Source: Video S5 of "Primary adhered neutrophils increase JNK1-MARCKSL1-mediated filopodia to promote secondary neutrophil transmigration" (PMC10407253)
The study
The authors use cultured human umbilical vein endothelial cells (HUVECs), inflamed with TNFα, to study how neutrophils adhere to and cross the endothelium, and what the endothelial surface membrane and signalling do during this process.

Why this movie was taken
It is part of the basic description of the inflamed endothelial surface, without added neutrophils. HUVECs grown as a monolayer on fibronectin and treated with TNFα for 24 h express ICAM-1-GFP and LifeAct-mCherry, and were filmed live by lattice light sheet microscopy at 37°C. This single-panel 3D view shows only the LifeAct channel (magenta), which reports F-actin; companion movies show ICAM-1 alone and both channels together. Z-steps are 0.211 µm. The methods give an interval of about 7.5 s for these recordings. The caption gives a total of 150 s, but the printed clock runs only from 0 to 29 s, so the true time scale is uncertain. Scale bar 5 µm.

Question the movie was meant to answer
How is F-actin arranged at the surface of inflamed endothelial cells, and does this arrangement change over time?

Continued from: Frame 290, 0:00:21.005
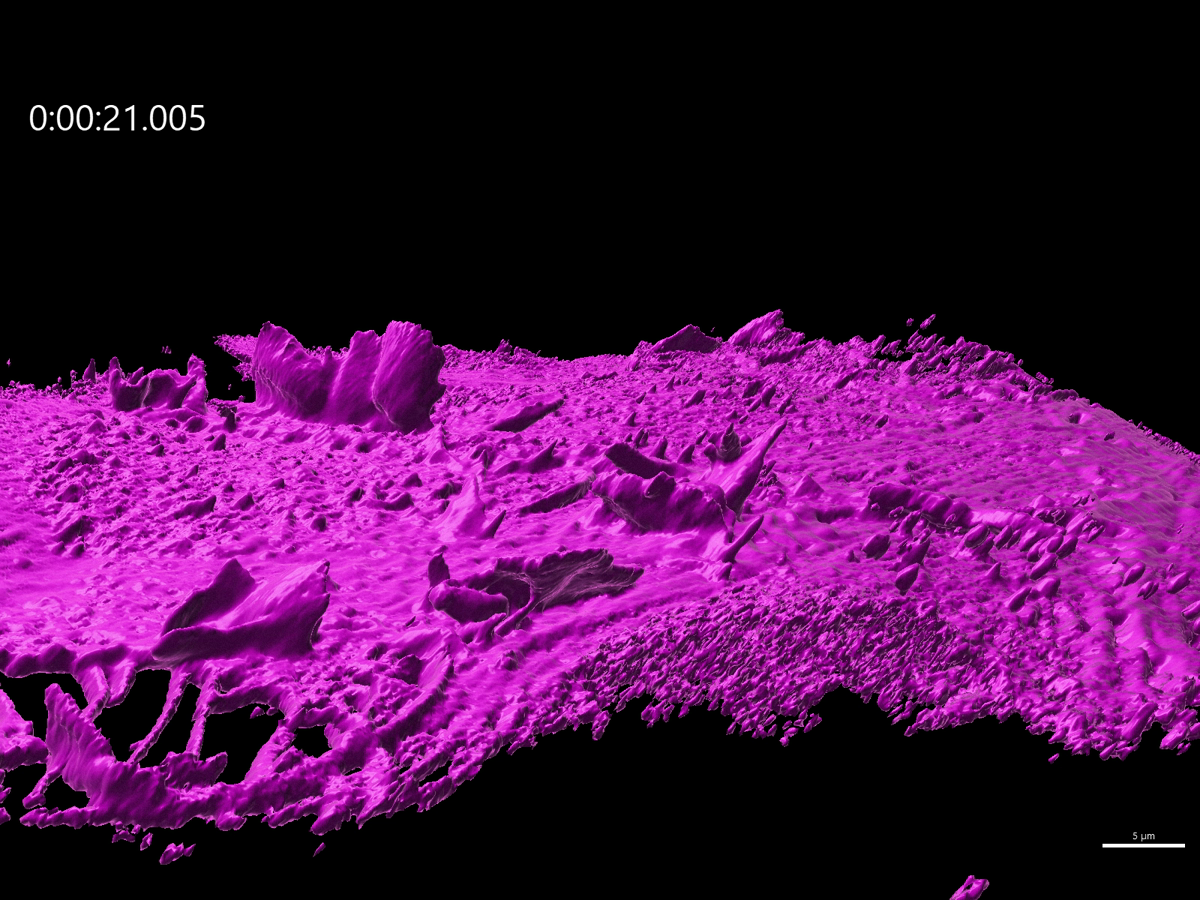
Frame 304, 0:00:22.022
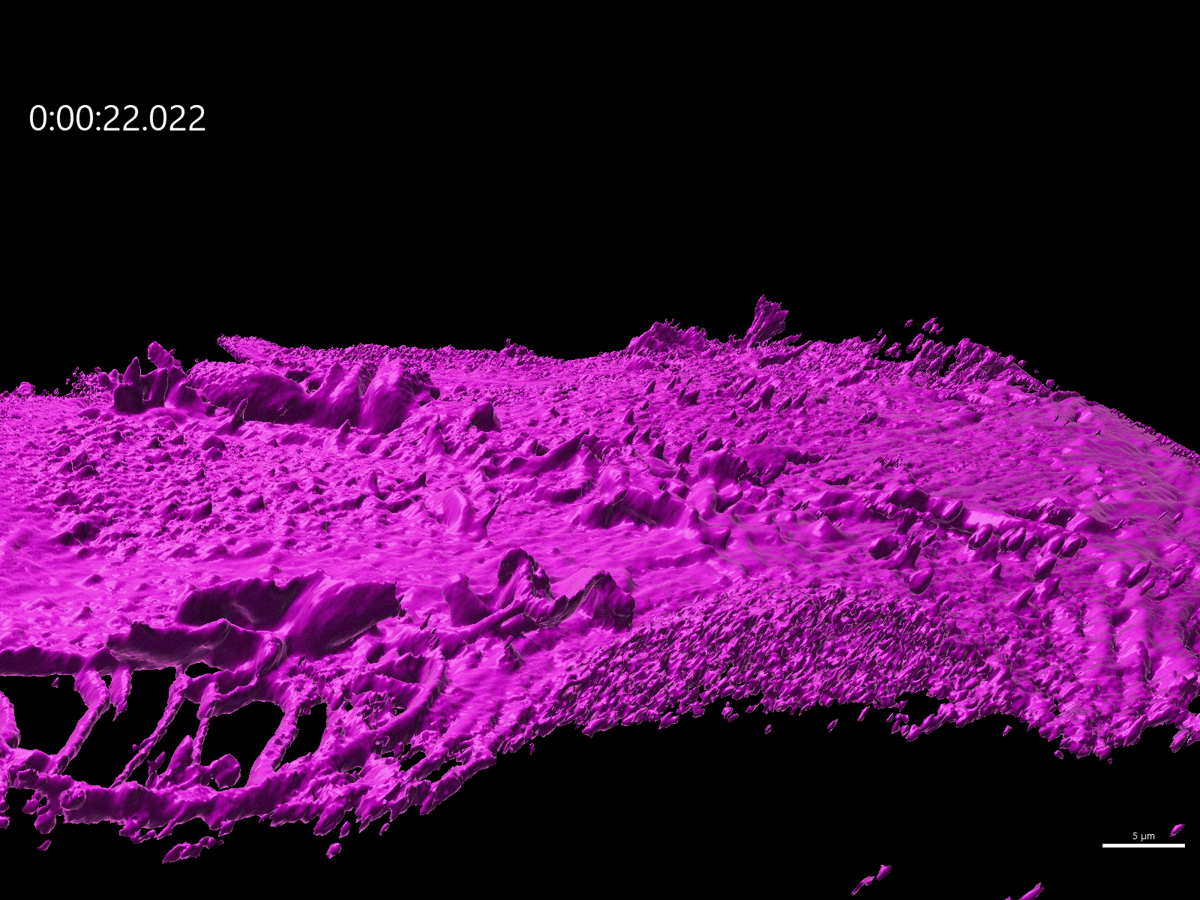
The endothelial cells lower several tall ruffles in a single recorded step, probably about 5 s, while spreading another sideways. The far curtain drops to low, rounded folds that keep most of its footprint, so it probably buckled onto the cortex more than it disassembled, with myosin pull or loss of filament support as possible triggers. The diagonal ridge's curled fold and long point also sink to low folds, and the sheet beyond the gap falls again, uncovering strands that still span it.

The gap-border ruffle instead widens from roughly 10 to over 15 µm and curves around a hollow. That outpaces typical polymerisation, so stored folds probably opened out; the cupped shape could precede macropinocytosis, but no closure is visible. Nearer the margin, the looped sheet rises into arched folds, and a far-edge flap stands upright.

After the shared expansion, several sites fall together, which allows a common influence, but the exceptions still favour local control. The bumpy fields keep their places.

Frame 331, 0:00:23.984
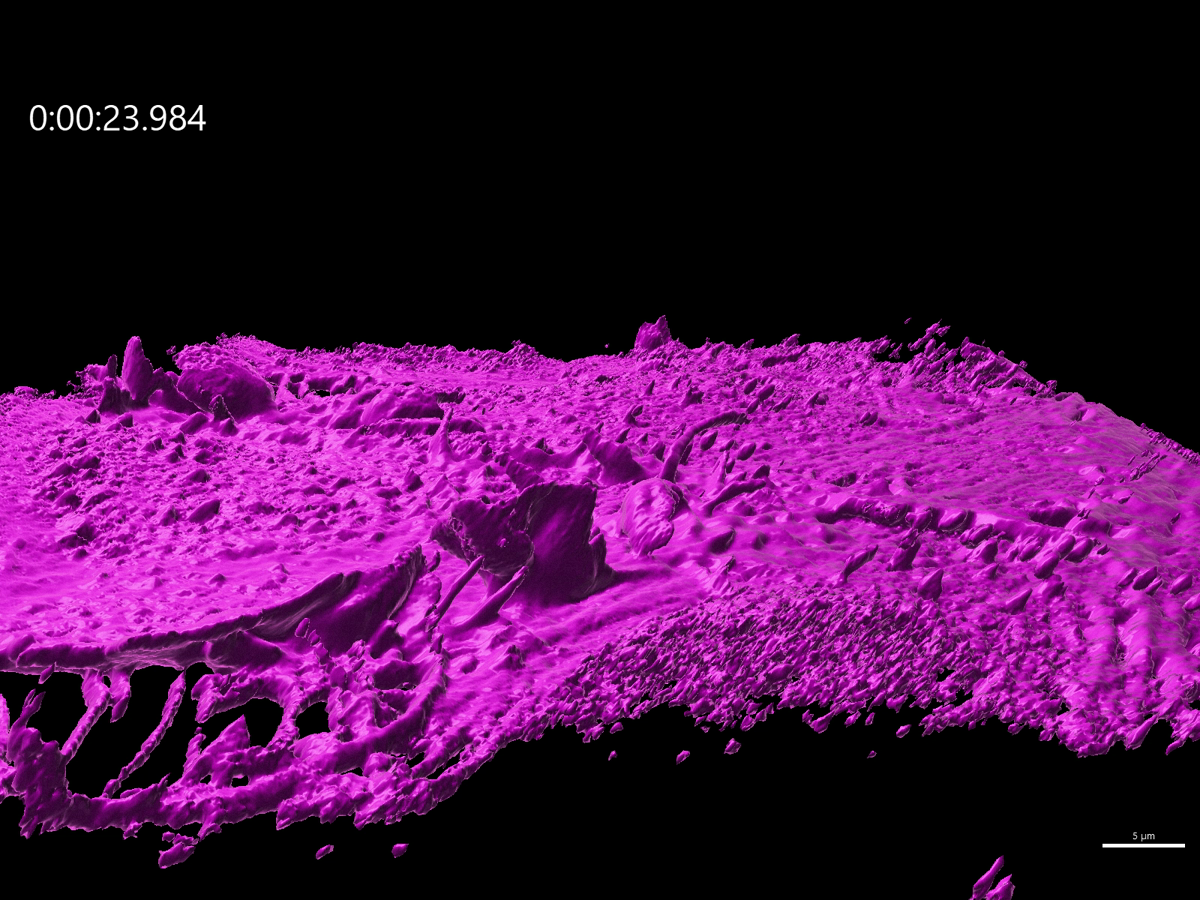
The endothelial cells swing a ruffle upright near the margin while unfolding the cupped one on the gap border, in a single recorded step, probably about 5 s. The arched folds become a broad, cupped sheet roughly 7 µm tall on much the same footprint, with two slender rods at its base. Existing membrane and actin probably unfurled, because polymerisation alone would be too slow; the rods may be bundles or rolled edges.

The gap-border ruffle loses its hollow and becomes one long, pleated, sloping sheet. This looks like a cup opening out, so it weakens my suggestion of macropinocytosis there.

On the diagonal ridge, low folds give way to a rounded, ribbed flap and a curved process about 8 µm long, again too long to be new growth. The far folds shrink to a knob and spike beside flattened remnants, so sites again diverge, favouring local control. Beyond the gap, LifeAct shows only a low clump where the companion ICAM-1 recording shows a membrane sheet several micrometres tall, so the actin surface can miss part of a standing fold. Two long gap strands hold while actin beside them rearranges, and the bumpy fields keep their places.

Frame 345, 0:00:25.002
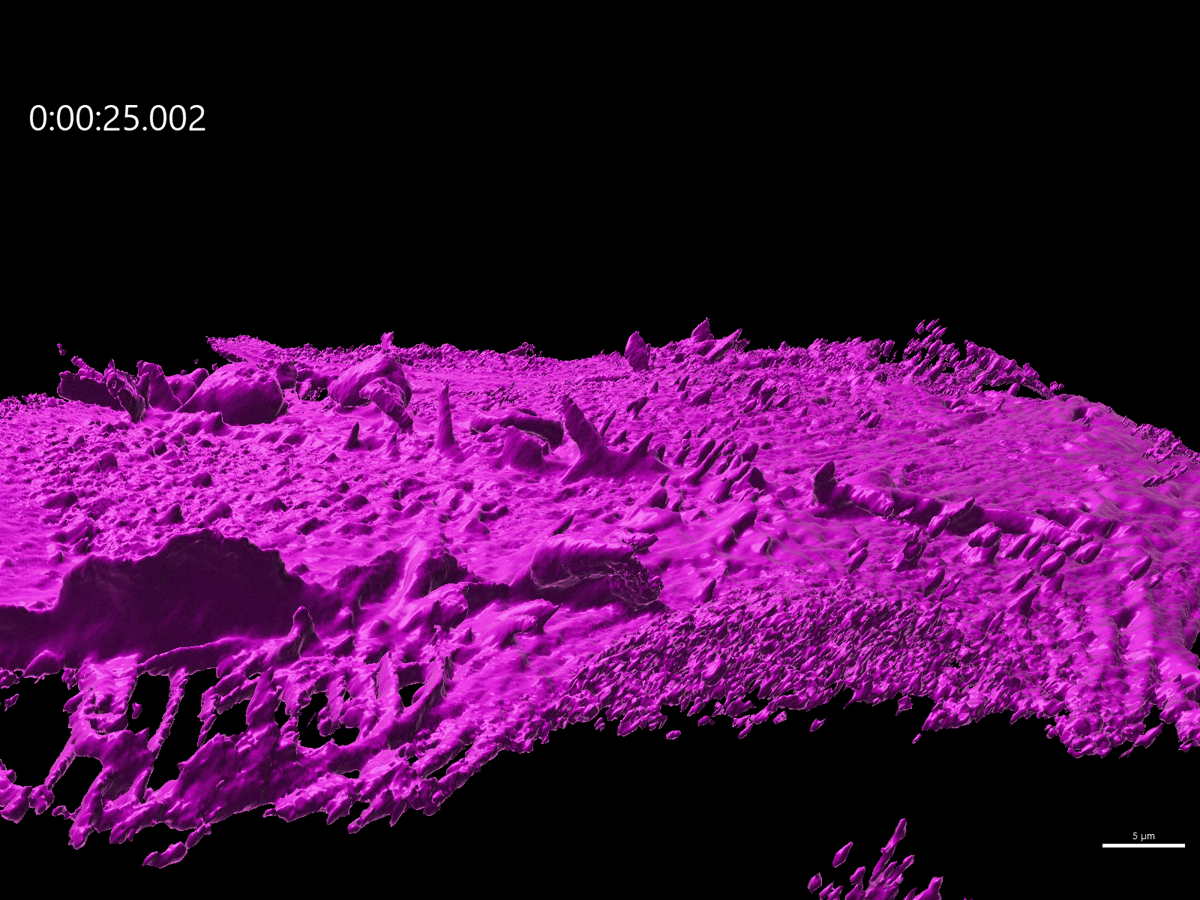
The endothelial cells erect a large ruffle along the gap border and keep it standing while another nearby collapses, over two recorded steps, probably about 10 s. The sloping, pleated sheet first swings up into a curtain more than 20 µm long and several micrometres tall, with a pointed flap at one end. It then keeps most of its height as the flap sinks into folds. The rise is too fast for assembly alone, but staying up suggests that Arp2/3-driven actin or bundling now supports the sheet, unlike most ruffles here.

Nearer the margin, the cupped sheet narrows, then drops into a low, elongated, curled fold, consistent with buckling. Farther back, a tall, twisted process appears, then gives way to a slender spike at about the same site, possibly by further furling. The diagonal ridge raises a pointed blade on a broad base, and the far folds become rounded mounds.

These opposite outcomes again favour local control. Long strands still span the gap, although webbed actin now joins their upper ends, and the bumpy fields keep their places.

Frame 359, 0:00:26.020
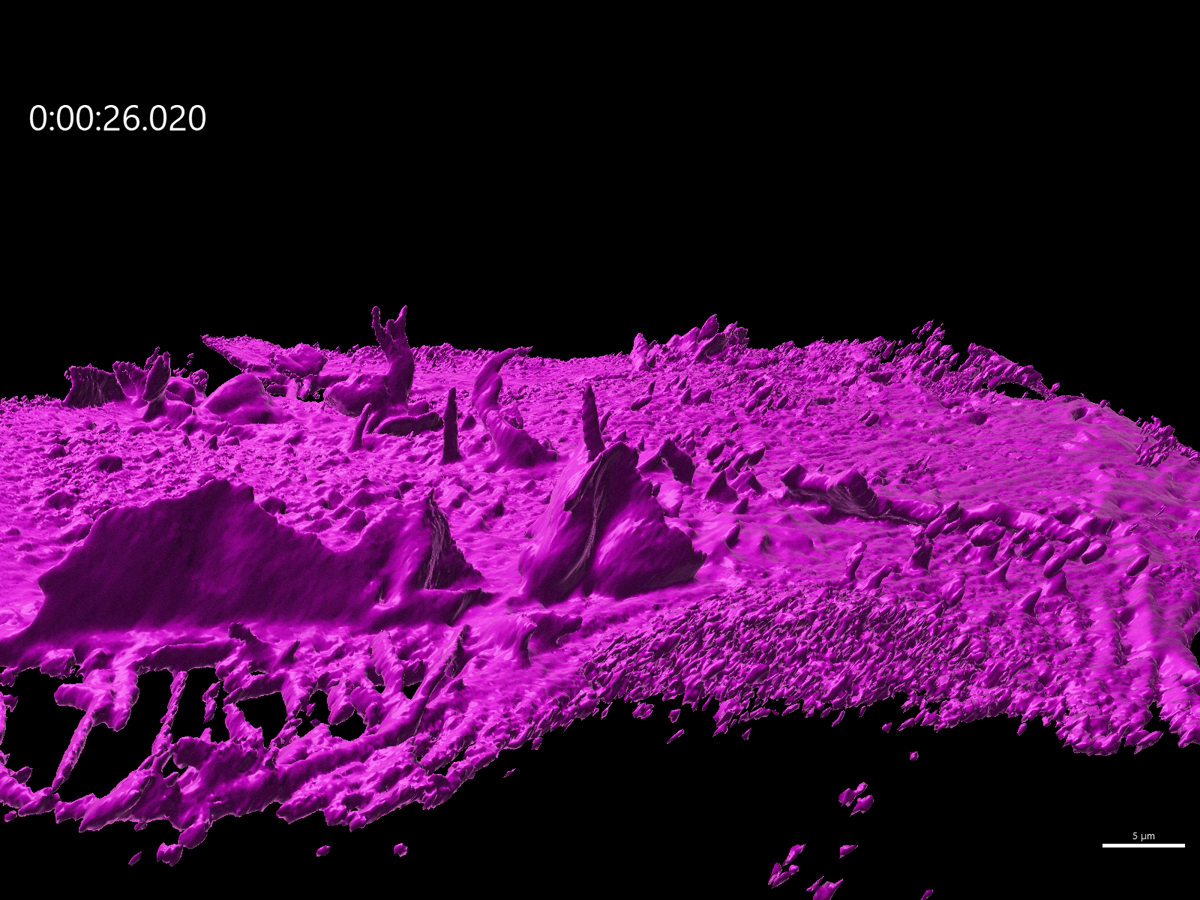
The endothelial cells keep the gap-border ruffle standing and raise it further while erecting another large sheet beside it, in a single recorded step, probably about 5 s. The curtain has now stood through three time points and gains roughly 1-2 µm in height. That is about 0.2-0.4 µm/s, so Arp2/3-driven assembly could supply part of it, but straightening of the sheet probably adds the rest. Staying up strengthens the case for internal actin support. Its far end, where the flap had sunk, rises again into a pleated point.

Nearer the margin, the low, curled fold becomes a creased, tent-like sheet 8-10 µm tall on much the same footprint. That is too fast for polymerisation alone, so the earlier collapse probably stored this membrane and actin as folds.

Farther back, the slender spike holds while a neighbouring low fold becomes a tall, curved process, and a far mound gives way to a forked one. Another mound flattens and a ridge blade lies down, so the rise is widespread but not uniform. The two long gap strands hold, the web at their upper ends thins, and the bumpy fields keep their places.

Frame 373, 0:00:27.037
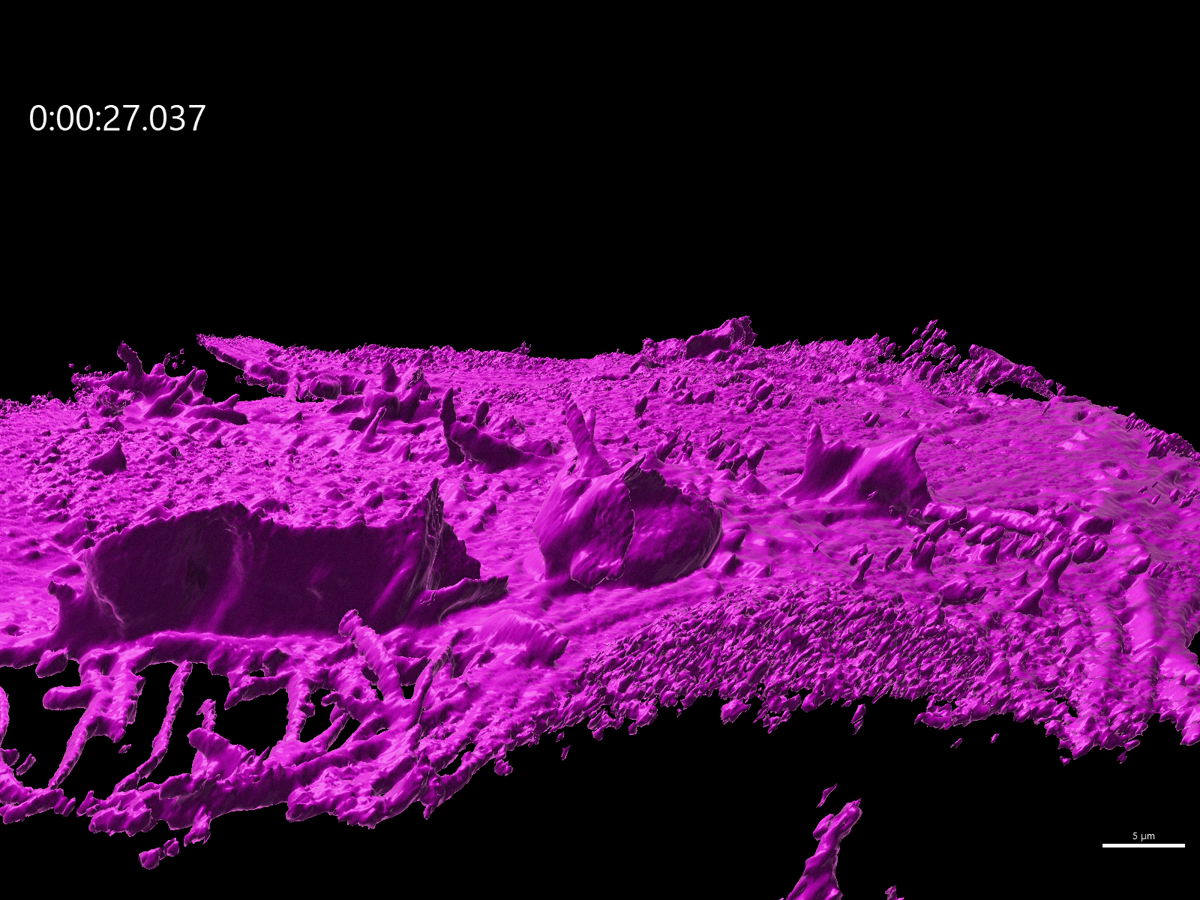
The endothelial cells keep both large ruffles standing while collapsing smaller ones farther back, in a single recorded step, probably about 5 s. The gap-border curtain has now stood through four time points, but its crest levels out as the peak drops by over 1 µm, the dip fills and one end draws in. Actin support therefore seems to hold the sheet up without fixing its outline, and Arp2/3-driven assembly or sideways tension could reshape it. Beside it, the creased tent bulges into a rounded, pouch-like fold on the same footprint. This could precede macropinosome closure, but no uptake is visible.

On the diagonal ridge, the low blade is replaced by a saddle-shaped sheet about 8 µm wide with two points, again too fast for assembly alone. Farther back, the forked process and mounds sink to stubs, and the tall, curved process gives way to a low fold, probably by toppling.

These opposite outcomes favour local control. The two long gap strands hold as a short rod rises near their upper ends, and the bumpy fields keep their places.

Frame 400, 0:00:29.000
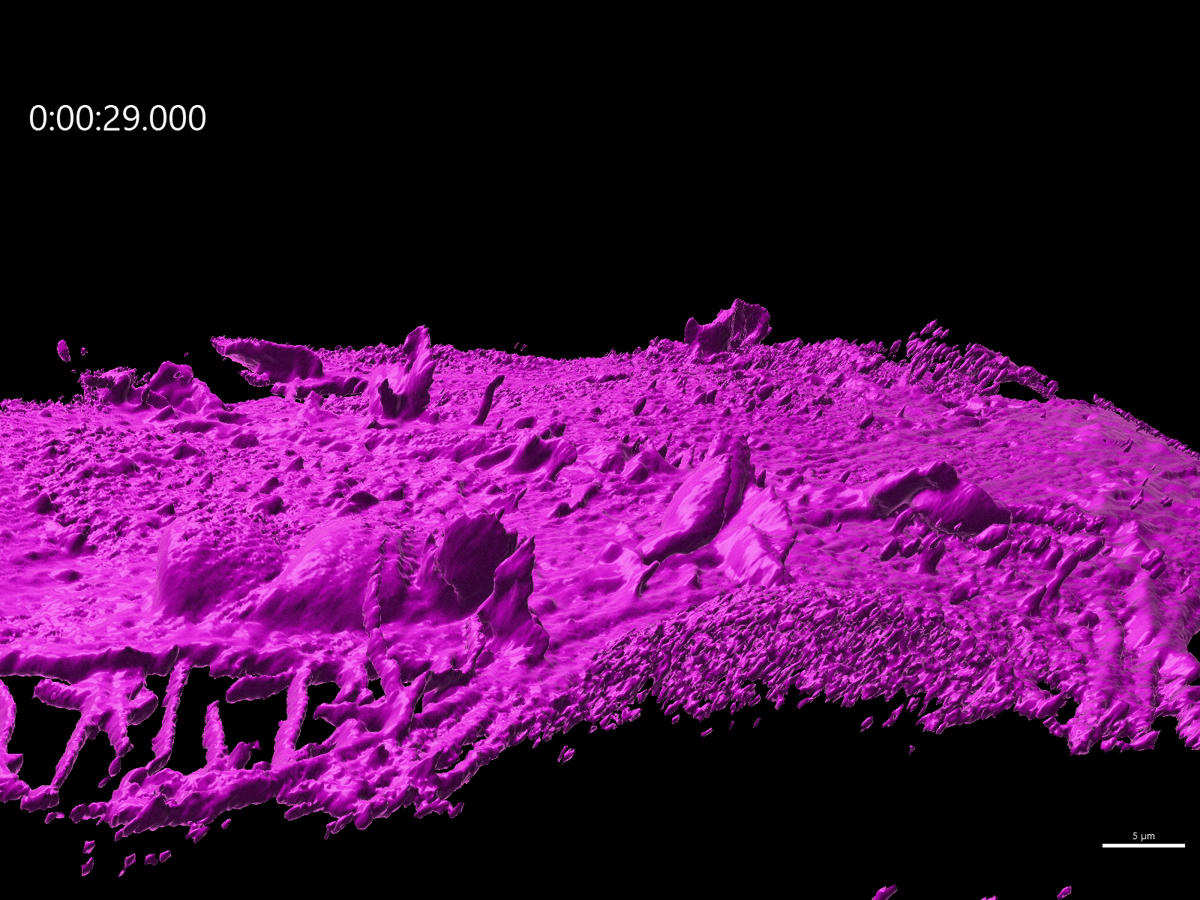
The endothelial cells bring down the large gap-border curtain after it had stood for four time points, over two recorded steps, probably about 10 s. In the first, two broad mounds with cortex-like bumps lie where it stood; they persist in the second, slightly lower. The companion ICAM-1 recording shows the same mounds and no standing curtain, so the membrane fell with the actin. The sheet may have folded back and draped over the cortex, or its fall may have exposed swellings behind it. Its actin support was thus temporary, and a cupped sheet then rises at its far end.

Beside it, the pouch-like fold opens into low lobes, then an upright, leaf-like fold with a pleated sheet, giving no support for macropinosome closure. The diagonal ridge's saddle becomes a rounded knob, then low folds, while far flaps rise.

The long gap strands persist, and the bumpy fields keep their places though not their individual bumps. This inflamed surface therefore combines a steady regional layout and anchored strands with constantly refolding ruffles, without neutrophils. Arp2/3 and myosin remain inferred drivers, and sparse sampling limits rate estimates.

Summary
TNFα-inflamed endothelial cells keep a steady regional layout of cortical actin while repeatedly raising and refolding free-standing, actin-rich sheets, without added neutrophils. At 0 s, smooth and bumpy cortex carries ridges, spikes and a knob on a neck, which collapses by about 3 s. From about 3 to 20 s, the diagonal ridge repeatedly erects flaps, domes and cups that fall into low folds (domed ruffle at 15.989 s), while sheets farther back follow their own course. At 21-22 s, ruffles enlarge at several sites, then some fall as the gap-border ruffle widens. By 25 s that ruffle stands as a curtain over 20 µm long; it lasts four time points, then gives way to mounds by 29 s. Two long actin strands cross the LifeAct gap from about 4-5 s onward. Arp2/3-driven assembly, cofilin disassembly, and myosin pull or buckling probably drive this, but LifeAct identifies none of them. Times follow the printed clock. The movie holds 30 time points, and each clock second is one step of probably about 5 s: that fits the caption's 150 s and the group's two-channel interval (PMC8437435).

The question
The movie answers this partly. It clearly shows that F-actin is arranged in distinct regions: smooth and bumpy cortex, ridges, spikes, large ruffles and long strands. It also shows that the free-standing structures change at every step: the knob at 0 s is a low cone by 3.052 s, a domed ruffle stands on the ridge at 15.989 s, a cupped one borders the gap at 22.022 s, and mounds lie there at 29.000 s. Gap strands hold position from step to step; bumpy fields keep their extent, but their individual bumps cannot be matched between time points. True rates remain uncertain because structures are hard to follow between steps, and a thresholded surface shows no filament organisation or weak actin. The companion ICAM-1 recording of the same field shows membrane over at least 94% of the gap, and some sheets with little LifeAct signal. Without untreated cells, this movie cannot attribute the movement to TNFα, although other lattice light sheet work found larger, more dynamic junctional protrusions after TNFα (PMC8437435).

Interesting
First, sheets several micrometres tall fall and return on the same footprint (about 19-21 s and 25-26 s). The cells may store membrane and actin as folds and re-erect them; in epithelial cells, ruffles collapsed after Rac1 was switched off and unfurled again on reactivation (PMC8042924). In the ICAM-1 recording the membrane falls with the actin at 19 s and 28-29 s. Confidence is moderate; faster imaging, plus acute Arp2/3 or myosin inhibition, would separate refolding from assembly.

Second, strands joined at both ends outlast most free spikes, although the gap they cross is covered by ICAM-1-bearing membrane. They are therefore more likely actin bundles within or beneath a weakly labelled cell margin than fibres in open space. Their persistence is fairly certain, their identity is not; VE-cadherin labelling, a marker for neighbouring cells and laser cutting to look for recoil would test this.

Third, ruffles recur at particular sites but often rise and fall out of step, and some form cups. This suggests local Rac1 activity, as measured at junctional protrusions in similar cells (PMC8437435), and possible macropinocytosis, although no uptake is visible. Confidence is moderate for local control and low for uptake; a Rac1 biosensor with a junction marker, and fluorescent dextran, would test them here.

